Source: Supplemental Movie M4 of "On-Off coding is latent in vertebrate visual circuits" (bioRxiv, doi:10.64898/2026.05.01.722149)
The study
The authors image light responses in the eye and brain of larval zebrafish (6-8 days post fertilisation), using drugs and mutants to ask how On signals (to light onset) and Off signals (to light offset) are organised at successive stages of the visual pathway.

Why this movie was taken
It looks at central neurons in the optic tectum and downstream areas. Larvae are mounted dorsally in agarose and imaged by two-photon microscopy. According to the matching figure, central neurons carry nuclear GCaMP6s (HuC:H2B-GCaMP6s) and retinal ganglion cell axons carry membrane GCaMP6f (islet2b); both report calcium. Left: control (Ctrl). Right: GABA/Glycine block, with gabazine, TPMPA and strychnine injected into the brain. The corner square shows the full-field white light stimulus (presumably white on, black off). Movies are averaged over stimulus repeats and play at 5x real time. The greyscale mapping, scale bar and frame interval are not given.

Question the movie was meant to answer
How do brain neurons respond to light onset and offset, and does blocking inhibition locally in the brain change those responses?

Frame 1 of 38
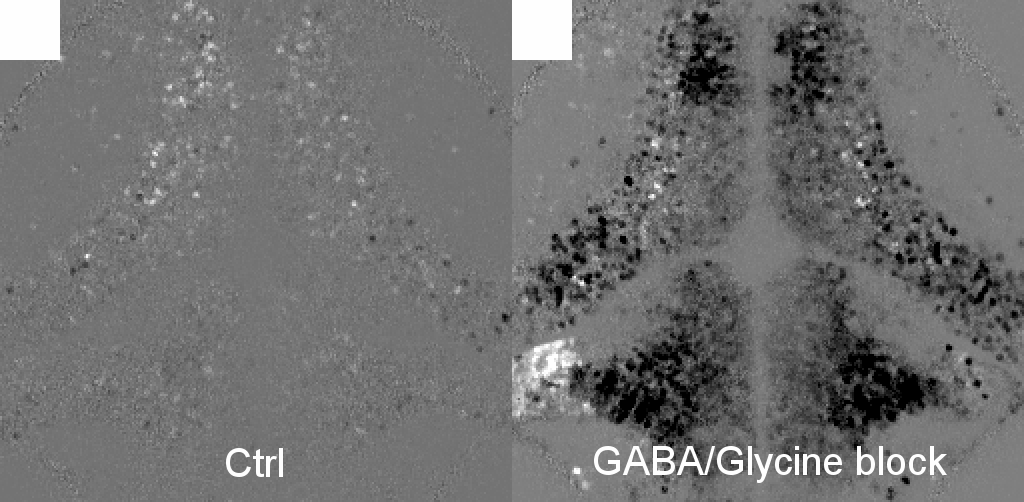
The tectum receives retinal ganglion cell axons in its lateral neuropil, where periventricular neurons, whose somata form the two bands diverging from the midline, extend their dendrites. Behind them lies the hindbrain, probably including cerebellum, a downstream target. Excitation from On and Off retinal channels is normally shaped by local GABAergic and glycinergic inhibition, which can limit which neurons fire, how strongly and for how long. Gabazine, TPMPA and strychnine block GABA-A, GABA-A-rho and glycine receptors, so the experiment asks which On and Off preferences depend on brain inhibition rather than arriving from the eye.

The light is presumably on. In control, a scattered minority of tectal neurons, mostly anterior, have nuclear calcium above what seems to be a mid-grey reference, while the hindbrain is nearly flat. Under block, many tectal and hindbrain neurons sit well below reference, with only a few tectal somata and one lateral hindbrain patch above it. This darkness need not mean suppression by light: if the reference is a cycle average, these cells may simply be much more active in another phase. Nuclear GCaMP6s is slow, so one frame cannot separate a new light response from decay of an earlier one. The neuropil shows little change.

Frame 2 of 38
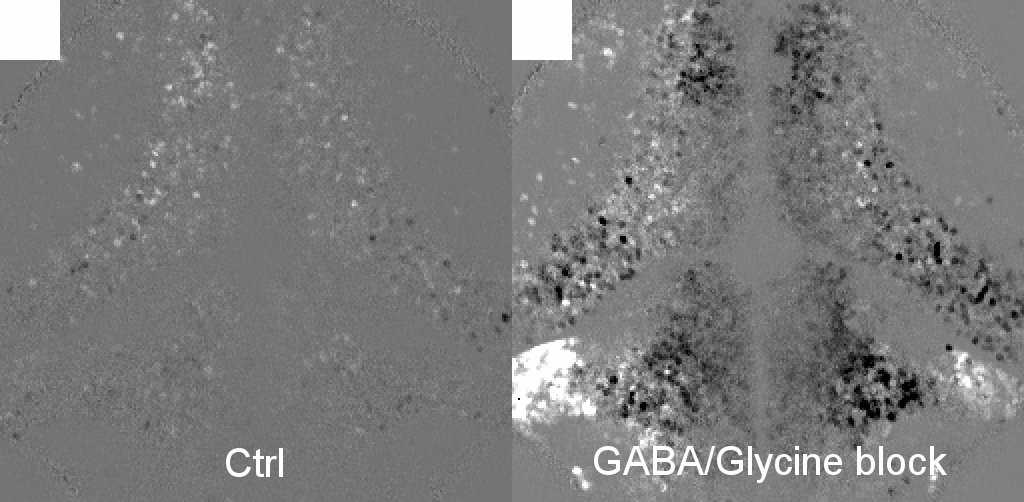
Under block, calcium is now climbing across much of the tectum and hindbrain while the light stays on, so these neurons are being recruited rather than simply decaying from an earlier response. The lateral hindbrain leads: the patch already active on one side strengthens and widens, its counterpart across the midline switches on, and adjacent, more medial neurons rise from far below reference toward it, some passing it. Many tectal somata rise too, and scattered cells within the neuropil, probably superficial interneurons, become active. This upward shift supports the idea that the earlier darkness was a low point in the cycle, not suppression by light.

In control, a couple of isolated neuropil cells begin a clear On response, while the raised anterior tectal neurons hardly change. Light therefore does excite single cells there, but their neighbours do not follow. Under block, without GABA and glycine receptors to limit it, excitation probably recruits neighbours through recurrent connections. The side-to-side lag could instead reflect uneven drug spread, and the lateral-to-medial order could reflect differing response latencies.

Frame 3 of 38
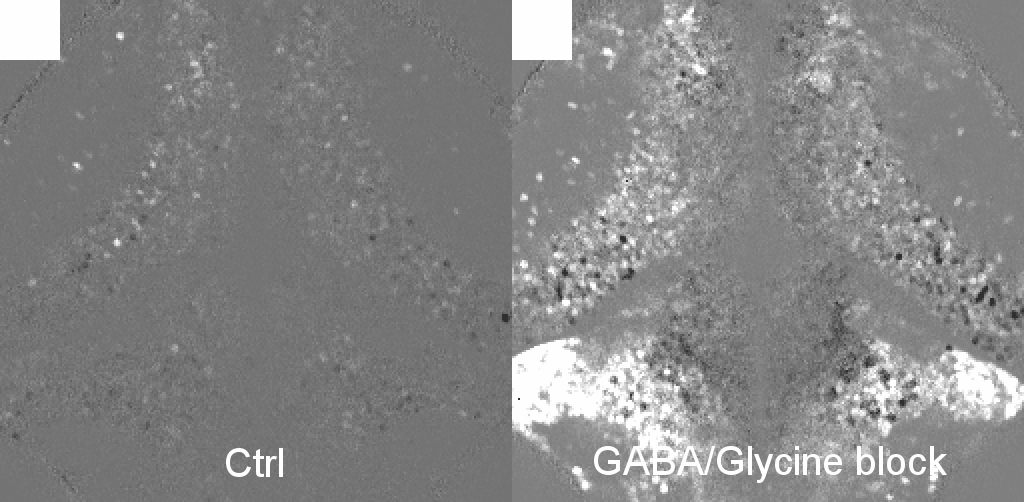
Under block, most tectal neurons have now joined the response to light. Both somatic bands rise above reference, including many anterior cells that were deeply below it one frame ago, and more neuropil cells become active. The far-lateral hindbrain is strongly active on both sides. The lagging side runs about one frame behind, with more low cells left in its intermediate hindbrain and posterolateral tectum, so its delay looks more like longer latency than lasting failure to respond. Activity also extends medially there, while neurons nearest the midline have risen only toward reference.

If this region is cerebellum, lost Golgi-cell inhibition may let visual input drive granule cells en masse, though recurrent excitation or input from the disinhibited tectum could do the same. Nuclear calcium lags firing, so the spikes may have come earlier.

Recruitment is not universal: scattered tectal neurons, especially posterolaterally, stay low, perhaps because they prefer Off or respond later. In control, the few responding neuropil cells become strongly active, but the raised anterior tectal cells start to fade, so the light response is not spreading.

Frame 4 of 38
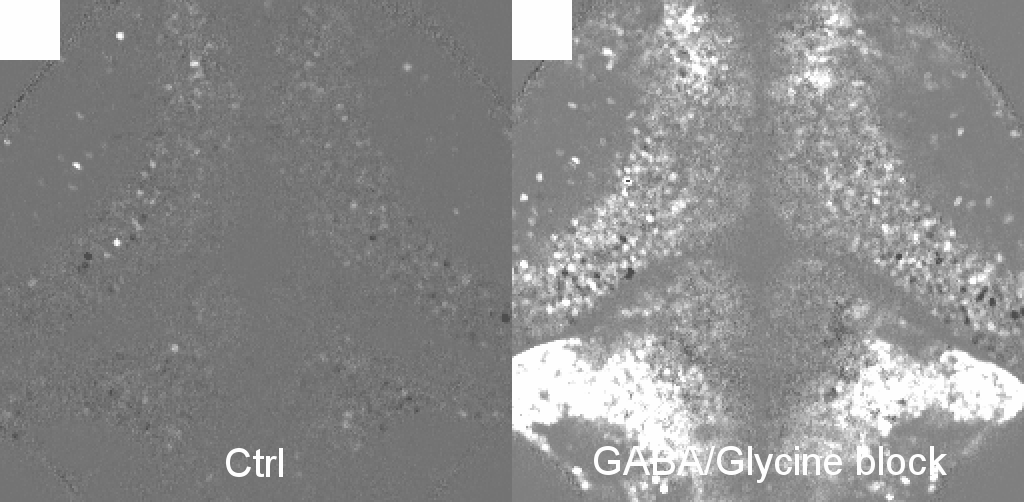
Under block, recruitment is now filling in its gaps. Within the hindbrain patch on the lagging side, most neurons that sat below reference among active neighbours have crossed above it, so the two sides are nearly matched. These holdouts were late rather than unresponsive, which also favours late responding over Off preference for the many tectal cells that have since risen. The anterior tectum has brightened strongly on both sides, and only scattered posterolateral neurons stay low, leaving them the better Off candidates.

The spread still weakens toward the midline: medial hindbrain neurons reach reference or slightly above, with a dark strip persisting beside the active zone. Those cells probably receive weaker or later excitatory drive. Such a graded, cell-by-cell fill-in fits recurrent excitation without inhibitory restraint, though slow nuclear calcium accumulation would also stagger the threshold crossings. The lateral hindbrain is saturated, so further growth there would be hidden.

Control stays sparse, with a few neuropil cells holding steady activity and the anterior tectal cells fading slightly.

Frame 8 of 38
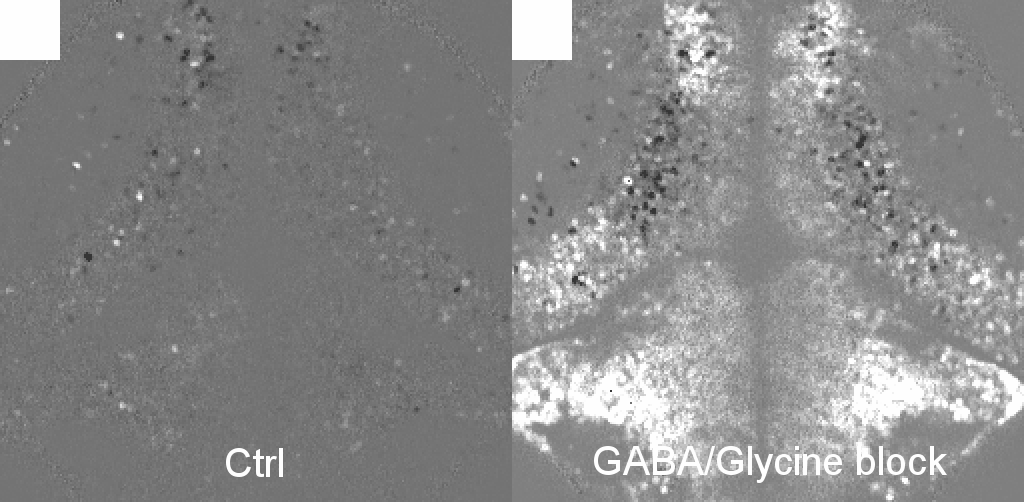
Under block, the light response has turned from recruitment into regional decay, although the light is still on. Neurons along the lateral part of the middle tectal somatic bands peak, then sink below reference on both sides, joined by some neuropil cells. Anterior and posterolateral tectal cells largely stay active. Firing in the middle group probably stopped earlier, since nuclear calcium clears slowly. With the targeted ionotropic inhibition blocked, this could reflect transient retinal input, synaptic depression, intrinsic adaptation or GABA-B signalling. If the reference is a cycle average, these neurons must be more active in another phase, so they could also respond to Off.

The medial hindbrain fills in, erasing its dark strip, while the lateral hindbrain begins to decline, consistent with a lateral-to-medial sequence. Most posterolateral tectal holdouts have risen too, so my earlier suggestion that they prefer Off looks wrong for many of them.

In control, scattered anterior tectal neurons also fall below reference, so falling activity during light is not unique to block.

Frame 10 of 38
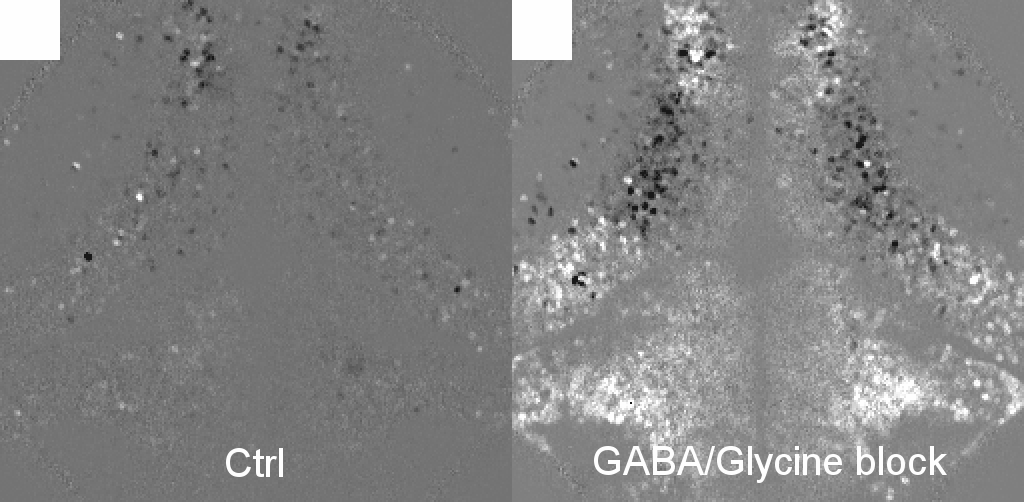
Under block, the burst triggered by light is subsiding across most regions while the light stays on. Lateral hindbrain neurons fall from near saturation to distinct, moderately active cells. The medial hindbrain and the midline-side midbrain neurons (tectum, perhaps also torus longitudinalis) fade too, so the earlier lateral-to-medial lag in the rise has become an overlapping decline. This smooth fall fits slow nuclear calcium clearance after firing drops, though some weaker firing could continue beneath it. Without GABA-A and glycine receptors, synaptic depression or potassium currents probably help end such a burst.

More middle tectal neurons drop below reference, and those already low sink further. Many anterior and most posterolateral cells fade but remain above it. A few neurons stay active among low neighbours, so response timing remains partly cell-specific rather than being set wholly by a shared network burst.

In control, more anterior tectal neurons sink below reference and the few neuropil On cells fade from near saturation. One small hindbrain patch dips slightly. These cells change slowly and separately, with no widespread rise and decay like that under block.

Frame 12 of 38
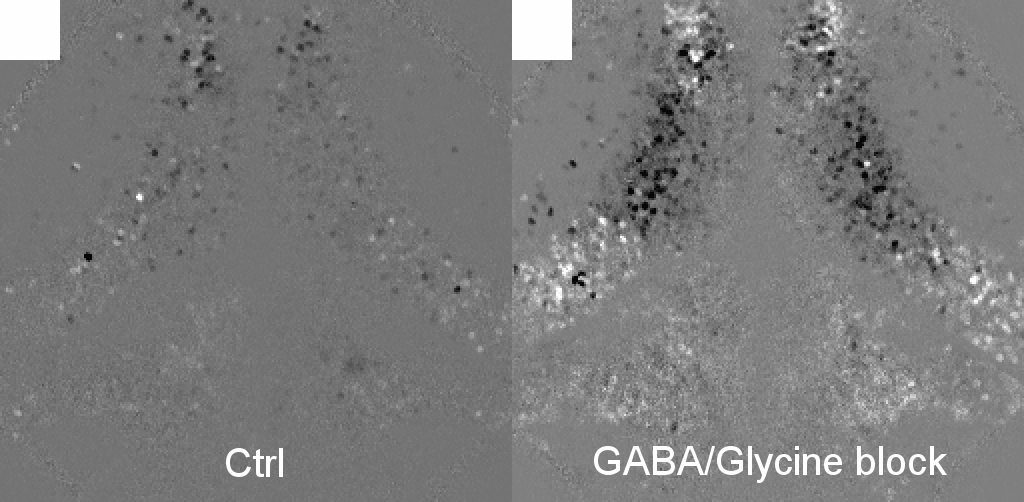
Under block, the hindbrain burst collapses while the light stays on, following the middle tectal bands, which fell first, and well ahead of the posterolateral tectum. Lateral hindbrain neurons drop from strong activity to a faint mix of cells just above and below reference, with slightly more remaining on one side. Medial neurons reach reference or dip just under it. This is probably not yet rest, since many of these cells began the movie far below reference.

Within the tectum, the low zone deepens and widens along the middle somatic bands, toward the midline and into the anterior cells, where about half are now below reference. The most anterior neurons fall steeply too but end near reference, while posterolateral neurons fade least. All these neurons carry the same slow nuclear indicator, so its clearance alone does not easily explain the regional difference. Posterolateral cells probably fire longer, perhaps from more sustained On input, although a higher, saturated peak could also delay their apparent decay.

Control anterior tectal neurons continue their gradual decline during light, and the neuropil On cells lose more of their elevation. The small hindbrain patch stays slightly low.

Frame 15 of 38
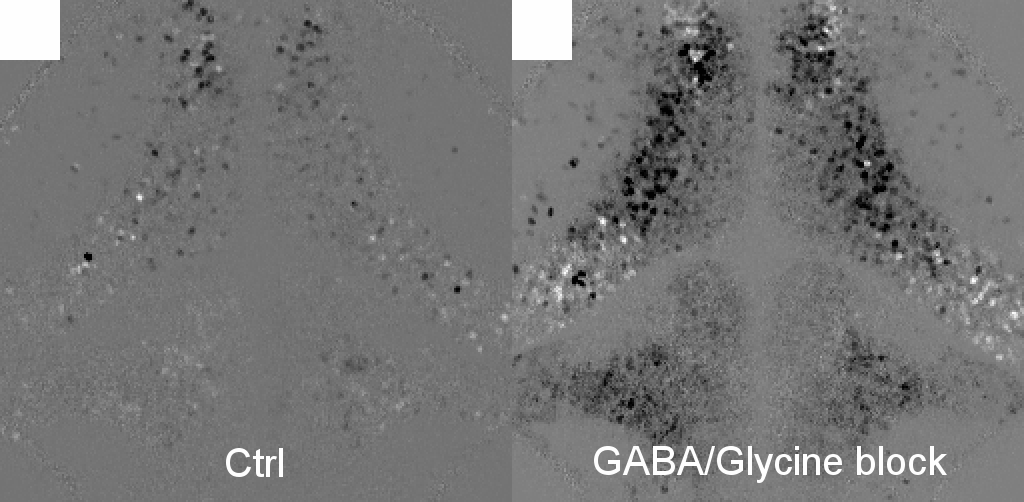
Under block, the hindbrain has passed through reference and is emptying of calcium while the light stays on, heading back toward the low state in which it began the movie. Lateral neurons fall furthest, medial ones only slightly, and the side that held more activity crosses last. The cells that rose most generally drop most, as expected if firing has largely stopped and nuclear calcium is clearing toward a between-bursts baseline. Active suppression by light is not needed to explain it, though it isn't excluded.

Most anterior tectal neurons now join the middle bands below reference, so their earlier persistence was mainly a delay. Posterolateral cells thin out, but about a third stay high, making them the best candidates for sustained On drive. A tight cluster among them remains deeply low, and probably fires more in another phase, perhaps at Off.

In control, most anterior tectal neurons are now below reference, a slow sinking that has run through the light period. It could be calcium clearing after earlier Off activity or suppression by light, and it involves far smaller changes than under block.

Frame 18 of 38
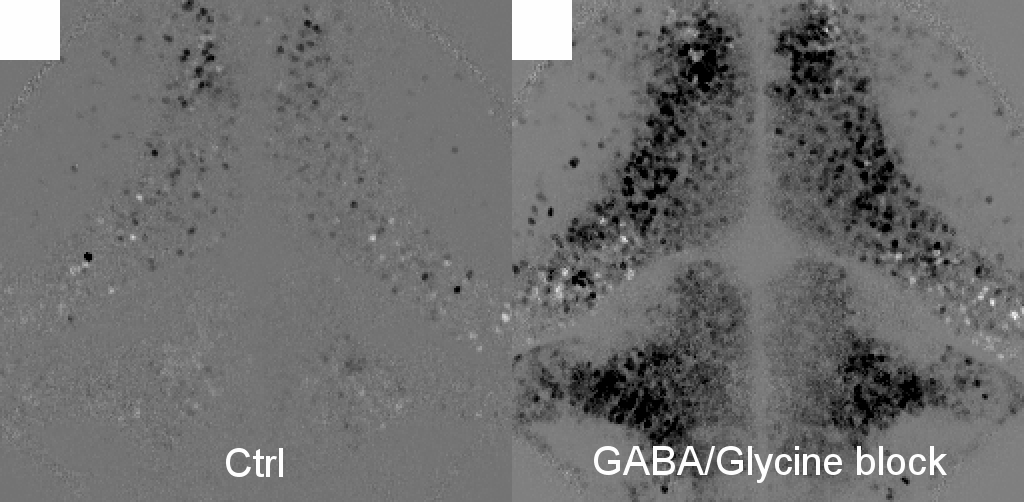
Under block, the brain is returning to its low-calcium state between bursts while the light stays on, and nearly every region now takes part. Lateral hindbrain neurons sink smoothly and deeply on both sides, with medial cells following more shallowly. That steady, unreversed fall fits continued calcium clearance after firing has largely stopped, and it shows that constant light does not sustain the hindbrain burst even without fast inhibition.

In the tectum, the low zone spreads into the remaining anterior cells and toward the posterolateral ends of the bands. Many posterolateral neurons that were still raised have crossed below reference, so sustained On drive now looks plausible only for the few that remain active; the rest were probably just slower to decay. The neurons are probably regaining excitability as depression or potassium currents wear off, but that cannot be seen here.

Control anterior tectal neurons level off near their lowest calcium of the light period, while scattered posterolateral cells stay slightly raised. Most other control cells, including the hindbrain, remain close to reference.

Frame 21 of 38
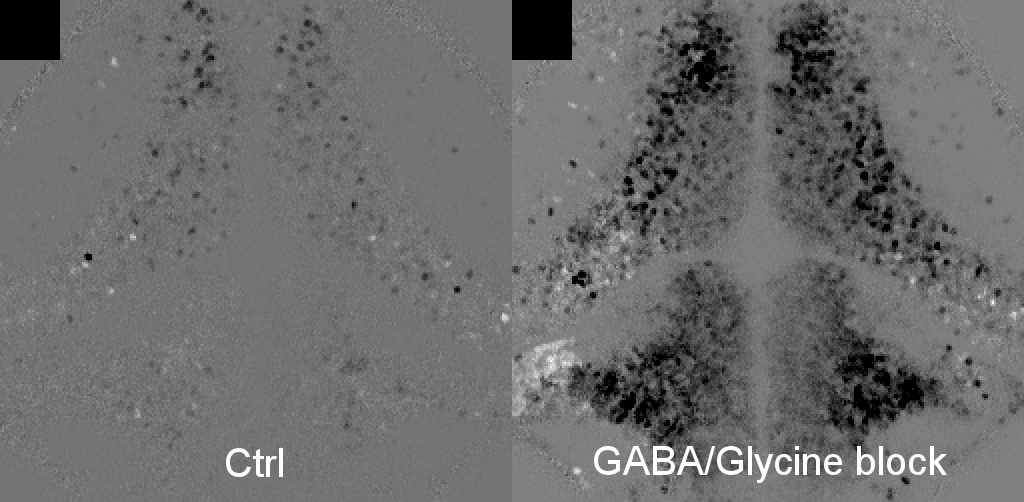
Light offset now triggers a new burst under block, so the disinhibited brain responds to Off as well as On. In the first dark frame, little has changed. By the next, neurons in the far lateral hindbrain on one side have jumped from below reference to clearly above it, many posterolateral tectal neurons on that side have risen, and several neuropil cells have switched on. As at onset, one side leads: the other tectum and hindbrain still hold their low calcium, as do most of the neighbouring hindbrain cells. The burst probably starts where excitability is highest or drug action strongest, then may recruit neighbours.

Since these regions also responded to light, pooled On and Off input is likely, though individual cells may differ. The deeply low posterolateral cluster I proposed as Off-preferring has not yet risen, but this early it cannot be judged.

In control, only isolated neuropil cells brighten while a few raised tectal cells fade, so any Off response remains sparse.

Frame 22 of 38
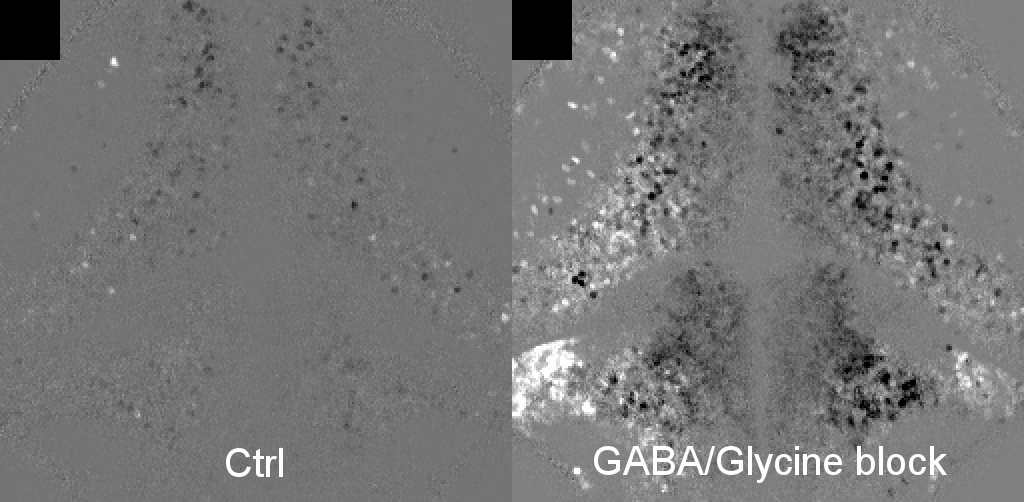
The Off burst under block is now spreading from its first site into neighbouring neurons and to the other side of the brain. In the leading lateral hindbrain, calcium nears saturation, and the adjacent, more medial cells climb out of their deep low, some already above reference. The opposite far-lateral hindbrain switches on one frame later, while neurons near the midline remain low. This repeats the lateral-to-medial order seen at light onset, suggesting that On and Off inputs engage the same recurrent circuit, although uneven drug spread could also favour one entry point.

In the tectum, many middle-band neurons rise on the leading side and fewer on the other, supporting the idea that cells that decayed early during light also respond to Off. Neuropil cells join on both sides. The low posterolateral cluster starts from so far below reference that it still looks dark, but one of its cells has already climbed most of the way, so a late Off response remains open.

In control, one neuropil cell nears saturation and low anterior tectal cells begin to return toward reference, so the Off response stays sparse without spreading.

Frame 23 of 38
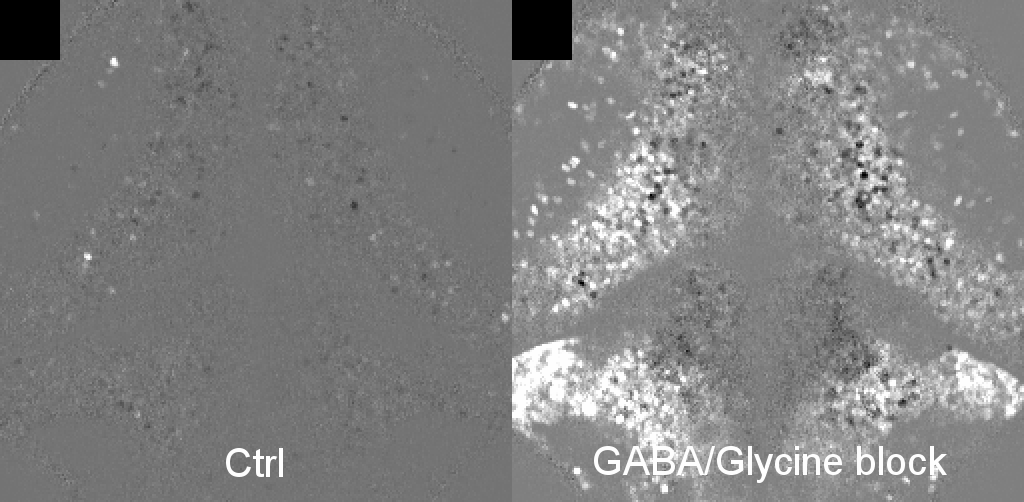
Under block, the Off burst has become bilateral within one frame, drawing in most of the tectum and lateral hindbrain. Middle tectal neurons, which fell early during light, now rise strongly on both sides, so as a population they respond to Off as well as On. Anterior cells climb from their deep low to around or above reference. Scattered middle-band holdouts, mostly on the lagging side, may be late or more On-preferring.

The opposite hindbrain has nearly caught up, and intermediate neurons on both sides cross above reference. More medial cells have risen but stay slightly low, so the gradient toward the midline persists. Such rapid filling-in fits recurrent excitation without fast inhibition, though shared Off input with staggered latencies could produce it too. The low posterolateral cluster is shrinking as some members rise, so it was partly late.

In control, many low anterior tectal neurons return toward reference and one lateral cell brightens. This could be modest Off excitation or release from suppression during light, but it does not become a burst.

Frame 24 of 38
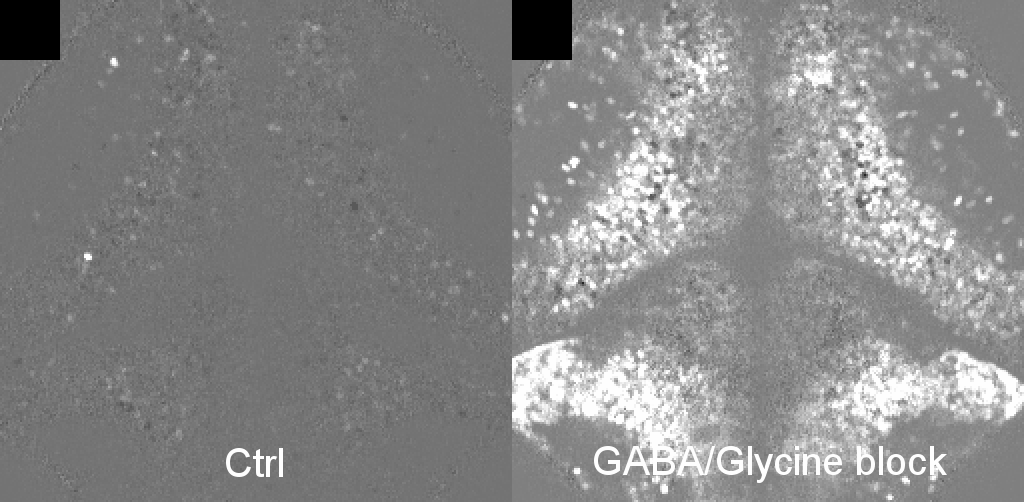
Under block, the Off burst is reaching its late followers while the light stays off. Anterior tectal neurons that were still low move to or above reference, and most remaining gaps in the middle bands close. The lagging lateral hindbrain fills in cell by cell until the two sides nearly match. Medial hindbrain neurons rise last and least, reaching reference or slightly above, with a few low pockets left. The Off burst thus repeats the lateral-to-medial order of the On burst, suggesting that circuit excitability, rather than stimulus polarity alone, shapes recruitment. Shared visual drive with staggered latencies could still contribute.

A small group of middle tectal neurons on the lagging side remains low, so they are now better candidates for On preference or weak drive. Most of the low posterolateral cells have risen, so I discounted their possible Off preference too early.

In control, anterior tectal neurons and a few hindbrain cells rise slightly, consistent with a weak Off response that intact inhibition probably keeps from spreading.

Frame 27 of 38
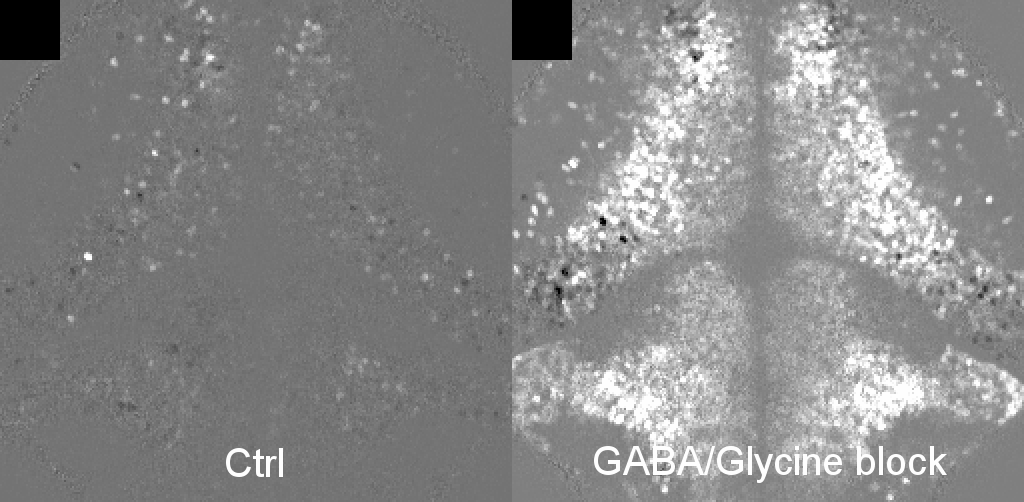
Under block, the Off burst has passed from spreading to regional decay, and the tectum decays in the opposite pattern to the On burst. Posterolateral neurons, which stayed raised longest during light, now fade first, and a growing cluster sinks below reference. Middle-band neurons, which fell early in light, stay strongly active. Lost inhibition therefore has not made the two responses identical: posterolateral cells probably receive relatively more On drive and middle cells more Off drive. A large On response would also raise a cell's cycle average, making it cross below reference sooner.

The far-lateral hindbrain drops from near saturation while its medial neighbours rise evenly above reference, so the lateral-to-medial sequence repeats in both recruitment and decay. Most middle-band holdouts have filled in, so they were late rather than On-preferring.

In control, scattered tectal neurons, especially anterior ones, rise distinctly while a few posterolateral cells dip. This Off response is delayed and selective, and remains sparse with inhibition intact.

